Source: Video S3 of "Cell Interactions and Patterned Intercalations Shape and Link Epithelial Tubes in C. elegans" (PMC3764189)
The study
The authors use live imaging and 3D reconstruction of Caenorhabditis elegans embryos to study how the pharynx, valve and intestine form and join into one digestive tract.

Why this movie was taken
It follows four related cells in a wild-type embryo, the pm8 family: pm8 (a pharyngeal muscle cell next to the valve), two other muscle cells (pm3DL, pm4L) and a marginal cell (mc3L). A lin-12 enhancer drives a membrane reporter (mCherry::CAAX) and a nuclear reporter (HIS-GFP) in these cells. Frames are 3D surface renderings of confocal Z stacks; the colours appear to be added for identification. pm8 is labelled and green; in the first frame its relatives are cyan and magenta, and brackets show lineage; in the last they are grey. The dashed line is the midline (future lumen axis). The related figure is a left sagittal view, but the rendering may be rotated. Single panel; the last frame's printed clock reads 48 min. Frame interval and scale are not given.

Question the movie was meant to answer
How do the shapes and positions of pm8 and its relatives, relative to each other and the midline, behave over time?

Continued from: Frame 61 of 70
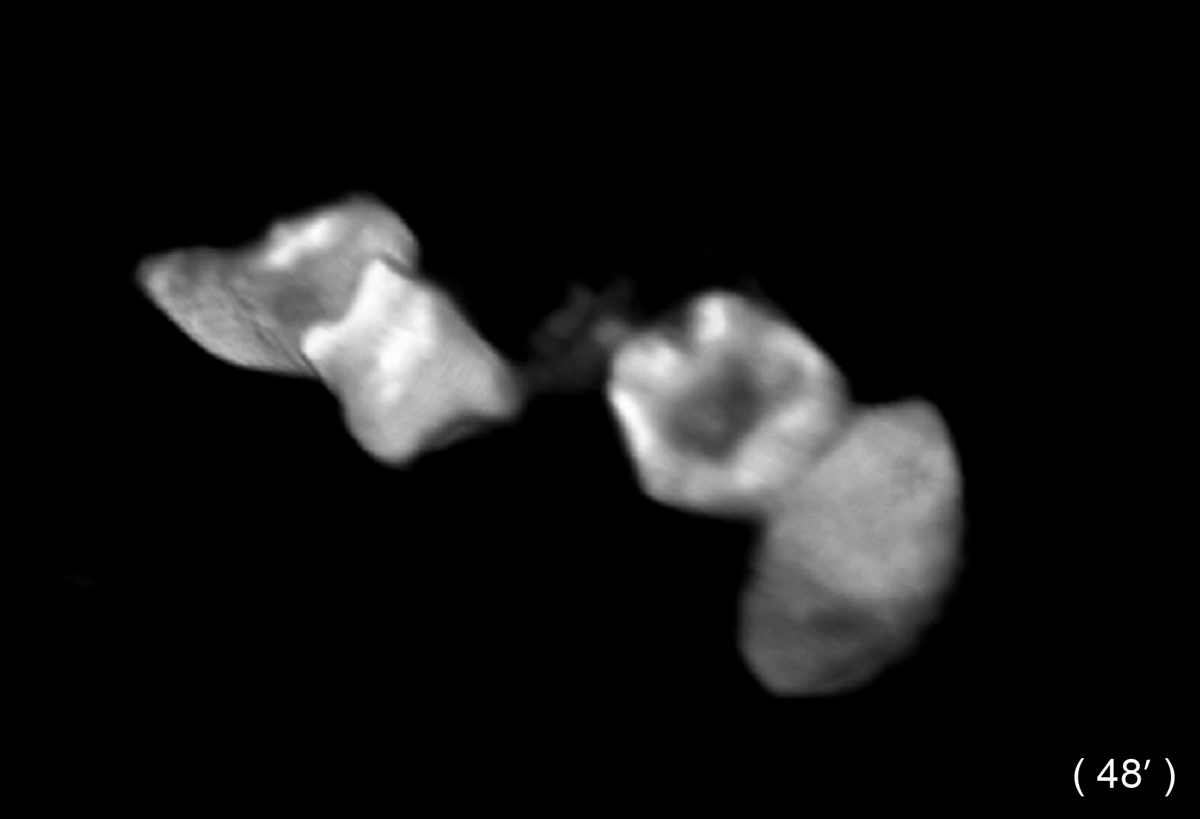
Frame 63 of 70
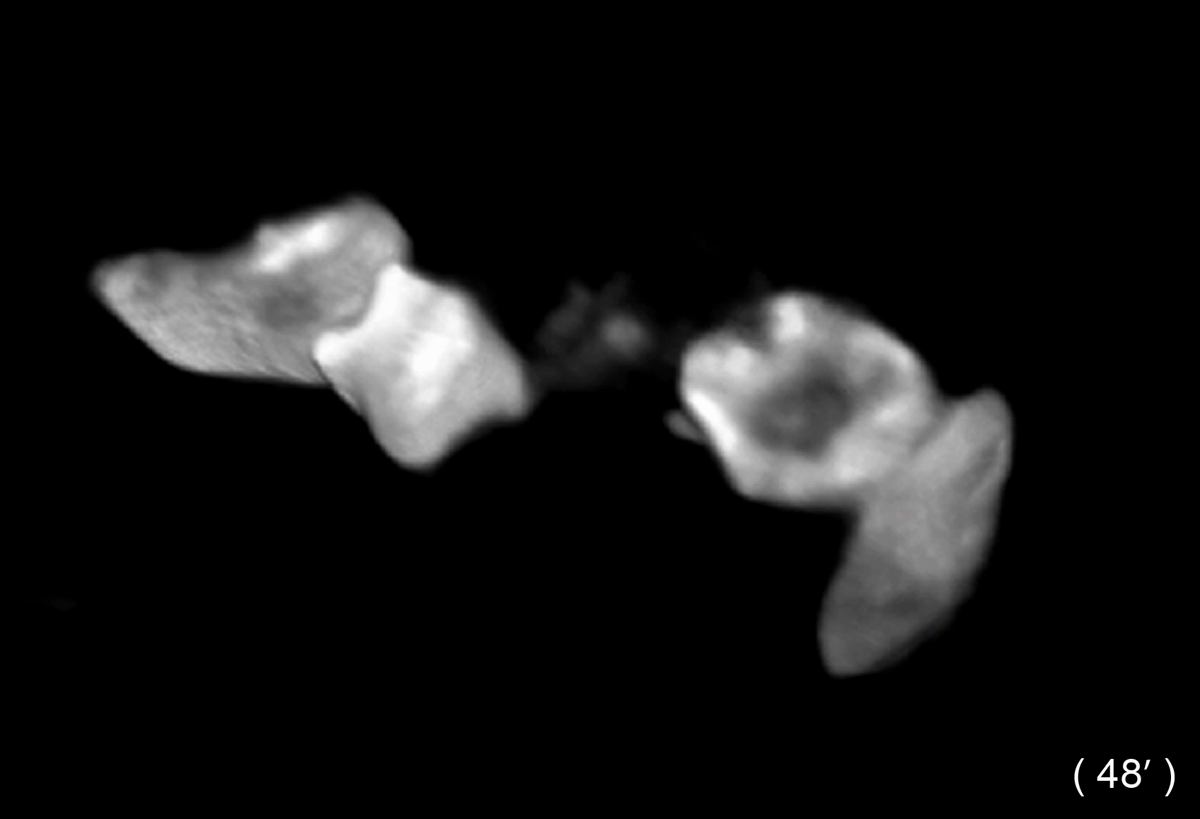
Pm8 has probably not changed, because the clock still reads 48 minutes and the reconstruction is simply turning from its rear face toward its edge. pm8 narrows sharply along the axis but keeps nearly its full dorsal–ventral height, which strengthens the view that it is a thin transverse plate at the back of the family. Its ventral part curves forward, giving a crescent profile. That could suit a cell bending around the future lumen, but no opening is visible.

The sister keeps her bright rim and dim, closed centre, still consistent with unlabelled interior rather than a hole. A small process slides out from behind her anterior side, so it probably lies on the far side; it could be her inner foot or part of pm8, but is unlikely to be new growth. The faint signal in the gap stays beside the anterior cell as the sister swings away, which weakens my suggestion that it is a foot linking them.

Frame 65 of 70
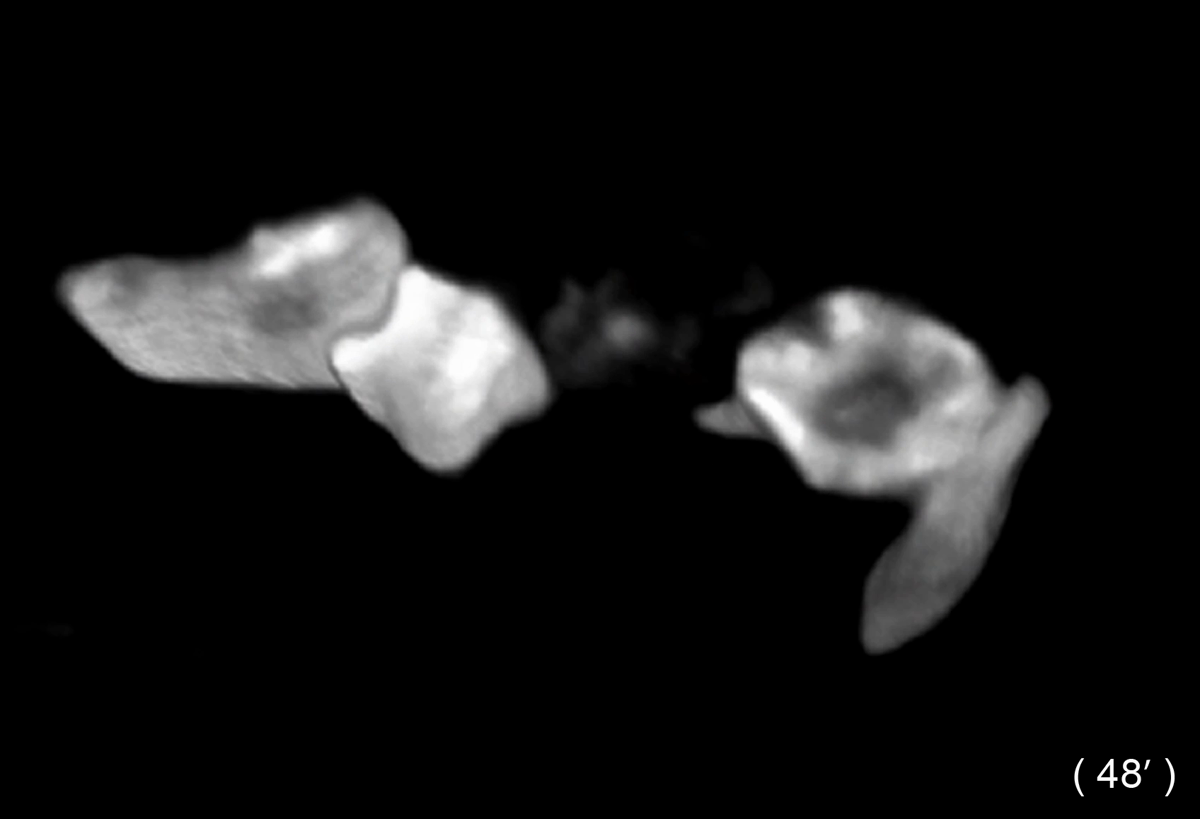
Pm8 has probably not changed, since the clock stays at 48 minutes and the reconstruction is still turning smoothly. Closer to edge-on, pm8 thins to a curved blade that keeps most of its dorsal–ventral length: its narrow dorsal end fits against the back of its sister, while its thicker ventral end bends forward beneath her. That supports a curved transverse plate capping the family, but a ring seen from its edge could also look like a band, so this angle cannot show whether pm8 encircles the lumen. A faint groove on its rear face disappears as that face turns away and could be a fold or the edge of a channel.

The process on the sister's anterior side is steadily uncovered as a tapered point directed forward. It is more likely her inner foot than part of pm8, which lies behind her. If so, she keeps a tapered inner end, as her anterior relatives had at the start, while pm8 remains a plate, though now one lying across the axis.

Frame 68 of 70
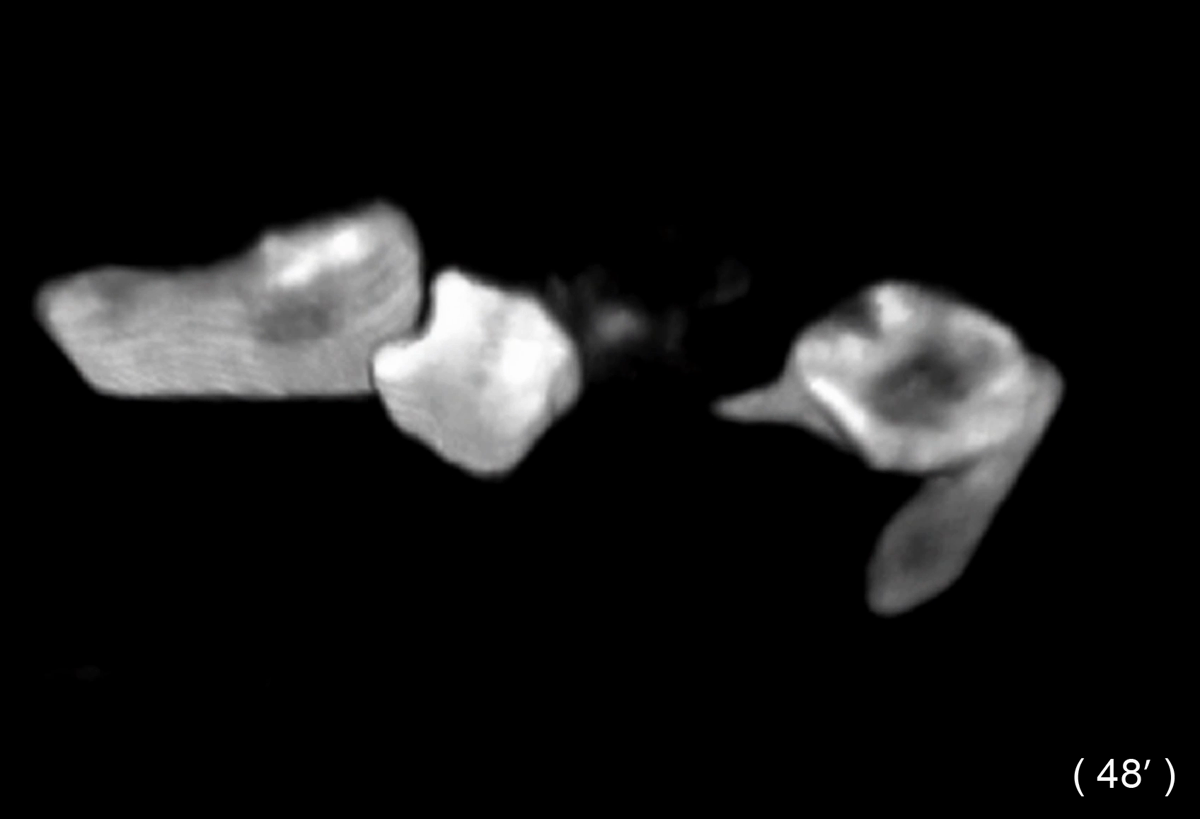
Pm8 has probably not changed: the clock still reads 48 minutes, and the whole family shifts smoothly together as the reconstruction turns toward a side view. This angle shows how pm8's volume is distributed. A narrow dorsal arm lies against the back of its sister, then bends into a thicker ventral lobe tucked forward beneath her. A dim patch comes into view inside that lobe, probably the nucleus, which would fit most of the cell body having moved ventrally with it. The bend suits a cell curving around the future lumen, but closure cannot be judged from the side.

The sister's forward point now joins her body through a broadening base below her bright rim, so it is very likely her own foot. Its apparent lengthening is uncovering rather than growth. A dark cleft opens between the two anterior cells, showing that they are less broadly joined than they looked, though they may still touch lower down.

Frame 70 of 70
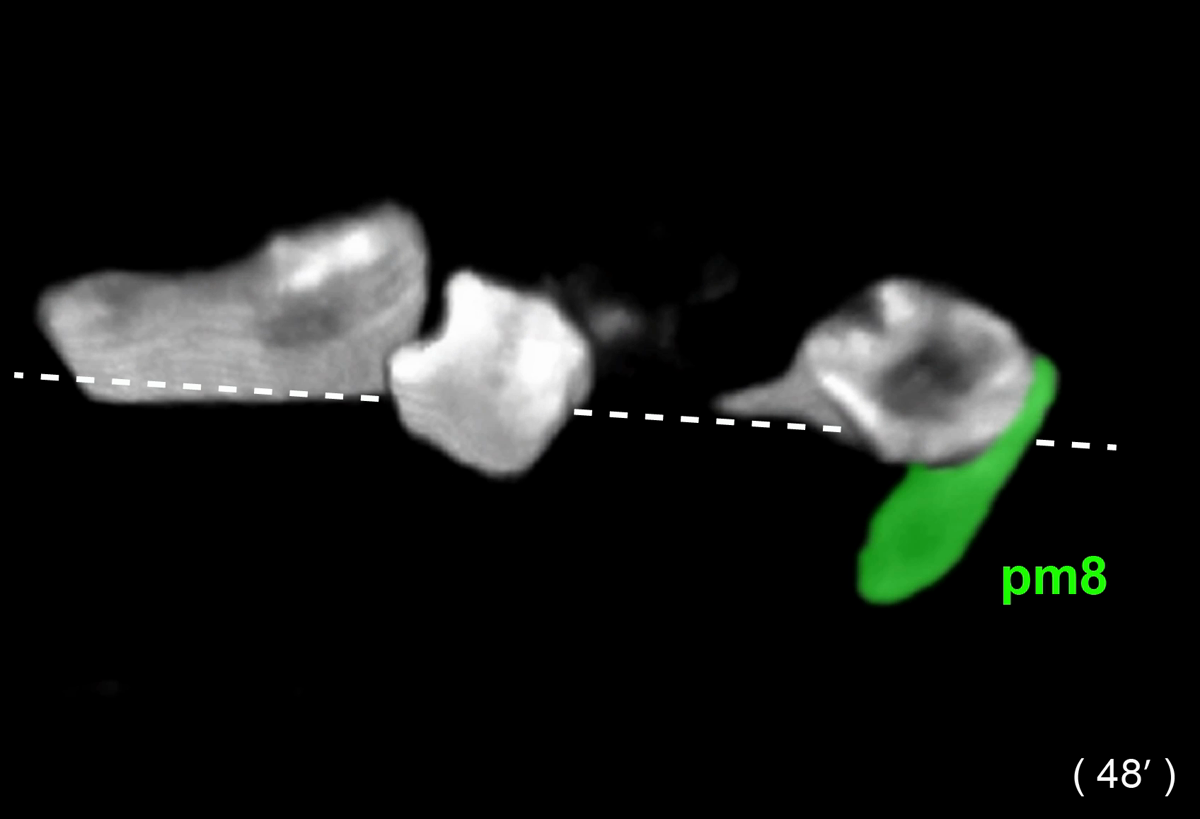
Pm8 ends the movie spanning the future lumen axis, with most of its body now ventral (nearly nine tenths of its profile in this side view) and only a narrow arm still dorsal behind its sister. The clock stays at 48 minutes, so the slight settling into side view is not cell movement. The restored overlay confirms that the bent blade, including the ventral lobe with its probable nucleus, is pm8.

The relatives remain largely dorsal. The sister's tapered foot runs almost along the midline, which supports retained apical anchorage. The line passes in front of the most anterior cell but behind its neighbour, as expected if they lie on opposite sides; the neighbour's dip below it may therefore be projection.

Over 48 minutes pm8 has thus moved across the axis, starting between 12 and 16 minutes, while its relatives stayed on their original side. In other work pm8 becomes a ring by wrapping the lumen and fusing with itself through AFF-1; wrapping, self-contact and auto-fusion is a known route to seamless tubes in *C. elegans* (PMC5931541). This movie shows the crossing that probably makes wrapping possible, but neither a closed ring nor fusion.

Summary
The pharyngeal primordium is becoming a tube around a midline where the lumen will open. Three of the pm8 relatives begin as elongated cells with inner ends gathered at that line, consistent with apical anchorage. pm8 starts with them on one side, dorsal-left by the compass, but is already a thin plate spread across the back of its sister, who is probably the marginal cell mc3DL. The first part of the movie only rotates this initial state. Once the clock runs, pm8 reshapes for 12 minutes without crossing. Between 12 and 16 minutes a pointed front breaks out beyond the midline, and by 20 minutes it is broad while the trailing dorsal-right tip has gone. About a third of pm8 lies beyond the starting line at 24–36 minutes and nearly half at 40–44. By 36–40 minutes the trailing neck narrows and is lost from view. At 48 minutes, shown from several angles, pm8 is a bent plate spanning the axis, with a large ventral lobe and a narrow dorsal arm. In other work pm8 later encircles the lumen and fuses with itself; neither is visible here.

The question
The movie answers clearly for pm8's position and partly for the shapes. pm8 crosses the midline while its relatives stay mainly on the starting side: at 0 minutes essentially none of pm8 lies beyond the drawn line, and at 48 minutes 70–90% of its projected area does, depending on the view. pm8 changes from a transverse plate on one side to a bent blade across the axis. Its relatives also change, so they are not static references: the sister rounds up but keeps a tapered foot near the midline, and the anterior pair alters in outline. The drawn midline itself shifts between the first and last time points, so intermediate fractions are approximate, and ring closure cannot be judged.

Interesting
1. pm8's nucleus may cross with it. A small rounded dim patch lies in the final ventral lobe, suggesting whole-cell relocation rather than extension of an arm; the dim band at 28–36 minutes may only be shading. In the paper's companion recording, the HIS-GFP nucleus of the posterior cell beside mc3DL, probably pm8, shrinks and leaves the plane about 50 minutes into that recording (about 380 minutes of development), while mc3DL's stays. Moderately sure. Following that nucleus in three dimensions would test this; disrupting nuclear anchoring could show whether crossing needs nuclear movement.

2. The family spreads lengthwise. Between the side views in frames 1 and 70 its length roughly doubles in the picture, and the gap between sister pairs grows from almost nothing to about a tenth of the final length. This could reflect tissue elongation or intercalation by unlabelled neighbours. Moderately sure, as tilt or zoom may contribute, but in the companion recording the cell next to mc3DL also parts from it. Labelling all pharyngeal membranes with an apical junction marker would distinguish the causes.

3. pm8's edge is briefly irregular: a pointed front at 16 minutes, a hook at 28, shoulders at 36, then a smooth outline. These could be exploratory contacts, like the thin leading protrusions of rotating intestinal cells (PMC4817974), or passive squeezing between neighbours. Low confidence. Faster imaging with pm8-specific F-actin and basement-membrane markers, plus neighbour ablation, could separate these.

